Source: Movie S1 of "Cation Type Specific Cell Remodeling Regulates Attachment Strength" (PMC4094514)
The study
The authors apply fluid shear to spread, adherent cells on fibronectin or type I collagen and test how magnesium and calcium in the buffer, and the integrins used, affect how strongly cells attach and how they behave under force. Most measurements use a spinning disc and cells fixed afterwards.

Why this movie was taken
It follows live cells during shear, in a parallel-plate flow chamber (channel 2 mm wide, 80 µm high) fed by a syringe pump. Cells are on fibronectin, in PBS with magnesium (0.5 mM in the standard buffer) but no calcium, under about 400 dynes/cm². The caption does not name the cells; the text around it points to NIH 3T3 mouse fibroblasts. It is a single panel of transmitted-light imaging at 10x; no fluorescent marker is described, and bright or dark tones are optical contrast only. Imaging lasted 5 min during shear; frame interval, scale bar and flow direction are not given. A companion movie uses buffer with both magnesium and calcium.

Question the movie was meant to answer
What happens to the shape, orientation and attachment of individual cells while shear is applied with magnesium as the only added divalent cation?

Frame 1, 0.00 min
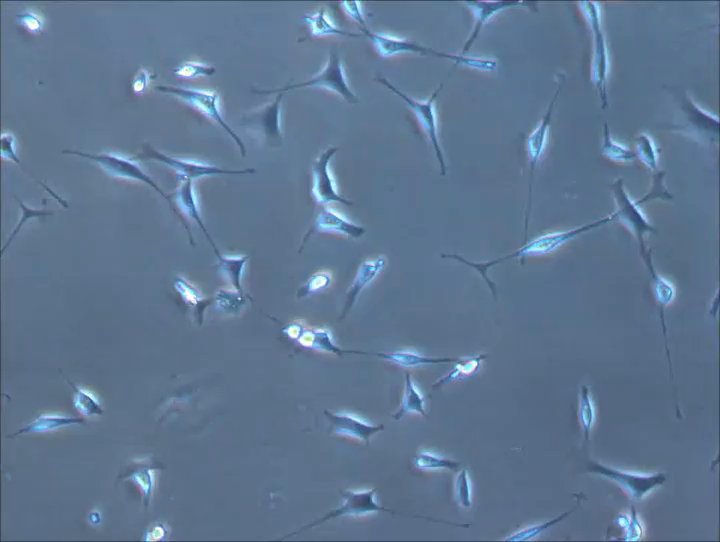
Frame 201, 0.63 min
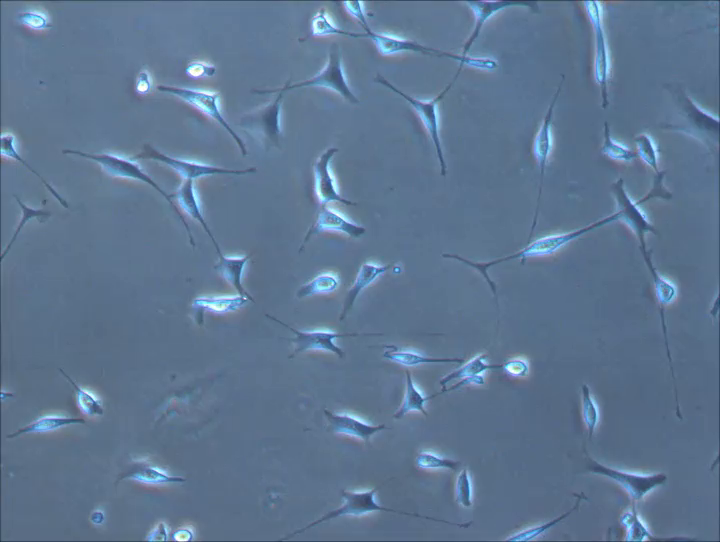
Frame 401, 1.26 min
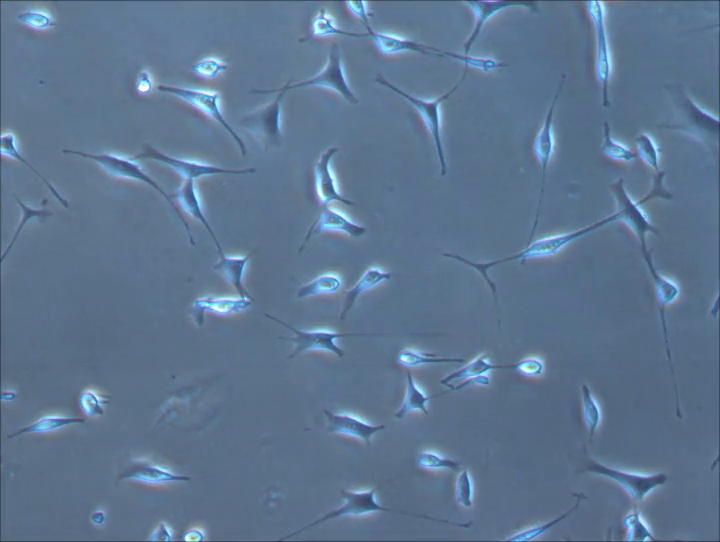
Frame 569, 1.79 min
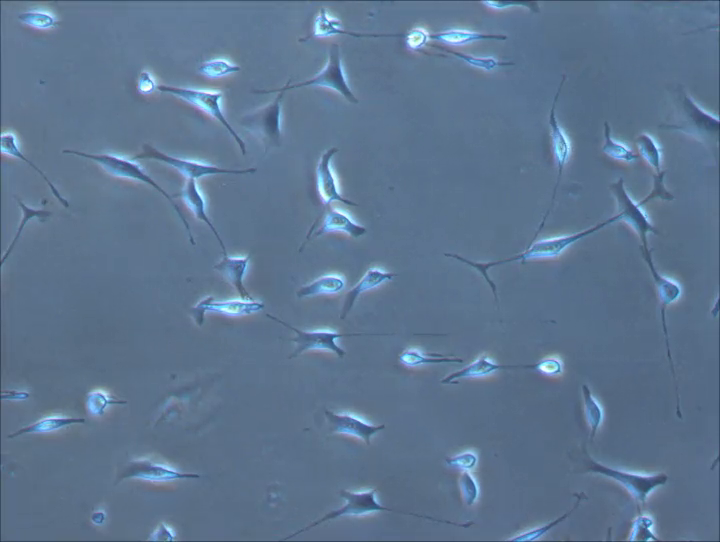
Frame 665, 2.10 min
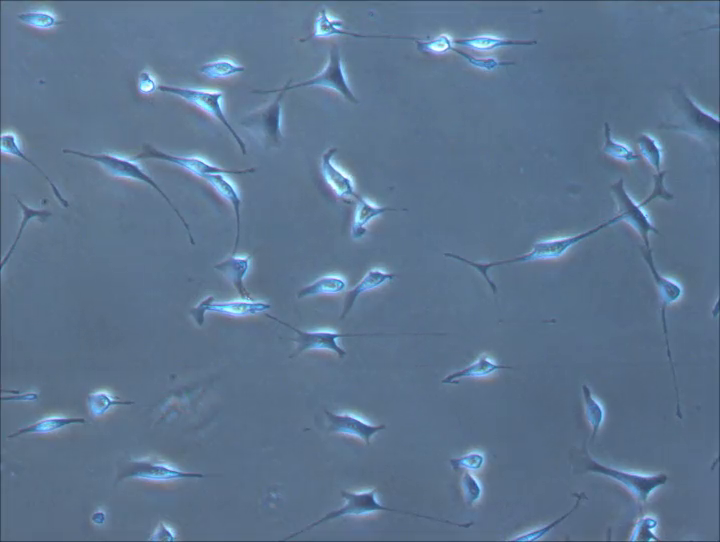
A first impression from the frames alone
A tethered cell creeps ever more slowly, then speeds up just before its link fails. Seen: after the first seconds the round cell advances in steps that shrink from about 0.2 to 1.6 min, read by eye. It moves clearly faster between about 1.71 and 1.79 min and is gone near 1.86. Established: a slowing phase followed by speeding up is the usual creep-to-failure pattern, and membrane tethers can draw on a limited membrane reservoir. Inference: the link may first use up or stiffen its reserve and then lose internal or anchoring bonds one after another. A competing cause is extra load, since a small spread cell collapsed onto this cluster near 1.70 min. If acceleration comes before failure without collisions, it would forecast rupture.

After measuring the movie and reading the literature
A knock precedes one tethered cell's loss
In one case, a round cell held by a thin strand in fast flow crept downstream slowly, then moved at least five times faster from the moment a loose neighbour hit its cluster and part of that cluster washed away, and it was lost about nine seconds later.

First, the limits. This is one collision in one movie; its cause cannot be tested by watching. Four strand-held bodies were followed in Movie S1. All four sped up before they were lost, but only one did so as another cell struck. A strike is therefore not needed for such speeding up in general, and my claim covers one cell.

That cell is round and hangs downstream of a spread host on a thin strand. Much as the first reader saw, it slowed: from 1.27 px/s early to 0.26 px/s at frames 352-400. The slowing had a long rebound, to 0.77 px/s, with no failure, so a speed rise alone does not forecast rupture. The host was also creeping; with its tip as reference the cell still slowed, to 0.20 px/s.

The speed-up is a step. A neighbour works loose at frame 538, lies on the cluster at 541-544, and by 547 it and a parallel lobe have gone. The track bends at 541, raw speed rising 5.2-fold and host-relative speed about 7.6-fold; nowhere else in the track is the slope rise even a fifth as large. Speed then held constant for five seconds before a final rise of about 1.7 s. Slight quickening at 535-541 and the field's highest median motion at 526-544 speak against a purely local trigger, but both are small, and the field calmed while the cell stayed fast. I put the collision and lobe loss at about 75% as trigger. Whether they removed a support, hurt the strand or took away shelter is unknown. So is the strand's make-up: Fig 3 shows an actin-containing tail at high shear.

The first reader's wider idea is not dead. A pair of round cells on another strand went smoothly from 2.65 to 5.9 px/s before loss, with no striking body in the kept frames. That is one clean case of four; rising into faster flow could explain it. The other two were losing their own anchors. Movie S2 showed no such tether in sampled frames and is no test.

The paper passages and figures opened describe peeling, alignment and tails, with no strand kinetics. The nearest paper shows neutrophils jumping when one load-bearing tether breaks. What remains new is small: a lasting, not momentary, speed rise in one strongly sheared fibroblast. For its main speed-up, this cell does not support spontaneous creep-to-failure.

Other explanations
1. Spontaneous creep-to-failure of this strand (about 17% for the main step; quite possible for the last 1.7 s). For: 535-541 slightly quick; final rise; the twin tether sped up unstruck. Against: flat fit before 538 and over 547-574; sharp bend at the strike.
2. Flow or pump change (about 5%). For: patch median at 526-544 is 0.053 px/s, the highest of 31 windows, and a separate deforming cell was gathering speed by 514-532. Against: the rise is ~0.01-0.02 px/s, the median falls to 0.035 and 0.029 afterwards while the target stays fast, and patches were few after 544 because cells left. Small changes are not excluded.
3. Drift, tracking or codec error (about 3%). Refreshes every ~50 frames. Against: edges, centroid, kymograph and host-relative track agree; static cell within about 0.7 px.
Twin tether (1 of 1): 2.65 to 5.9 px/s, acceleration 0.56 +/- 0.05 px/s2 (2 s.e.); no striking body in kept frames 103-145, strand left on the host after loss. Strand thinning or bond loss, rising into faster flow, or passing close to the target's cluster remain open.

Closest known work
Nearest: PMC4928115 (opened at passages). Rolling neutrophils jump forward when one of several load-bearing tethers breaks. Same: losing a support gives an abrupt speed rise. Differs: leukocytes on selectin at 10 dyn/cm2, short jumps, no collision. Left as new: one fibroblast at ~400 dynes/cm2 whose raised speed lasts seconds after neighbours are swept off.
PMC8230032 (opened at passages): review of tether viscoelasticity, force-dependent elongation, membrane reservoir and parallel tethers; covers the first reader's mechanism in general.
PMC10032539 (opened at passages): T. cruzi nanotubules extend fast for 2-4 s then creep; double tethers resist more. Same: fast-then-slow. Differs: parasite, much lower shear, no strike.
PMC6857480 (opened at passages): peeling versus catastrophic loss of remaining bonds.
PMC4256016: opening only.

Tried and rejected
Wrong cell tracked in a check, redone in a check. First twin and top-pair trackers jumped between blobs; the twin was remeasured by edges, the top pair only by kymograph. Top pair confounded: trailing part turns and lets go at 676-691. Bulb on a strand, 0.44 to 2.36 px/s from 1433, confounded: parent cell comes loose too. Checks included crops that gave no further tether measurement; not every small strand-held body in S1 was followed. The S2 blob detector was uninformative. Literature searches on creep before rupture returned mainly engineering materials.

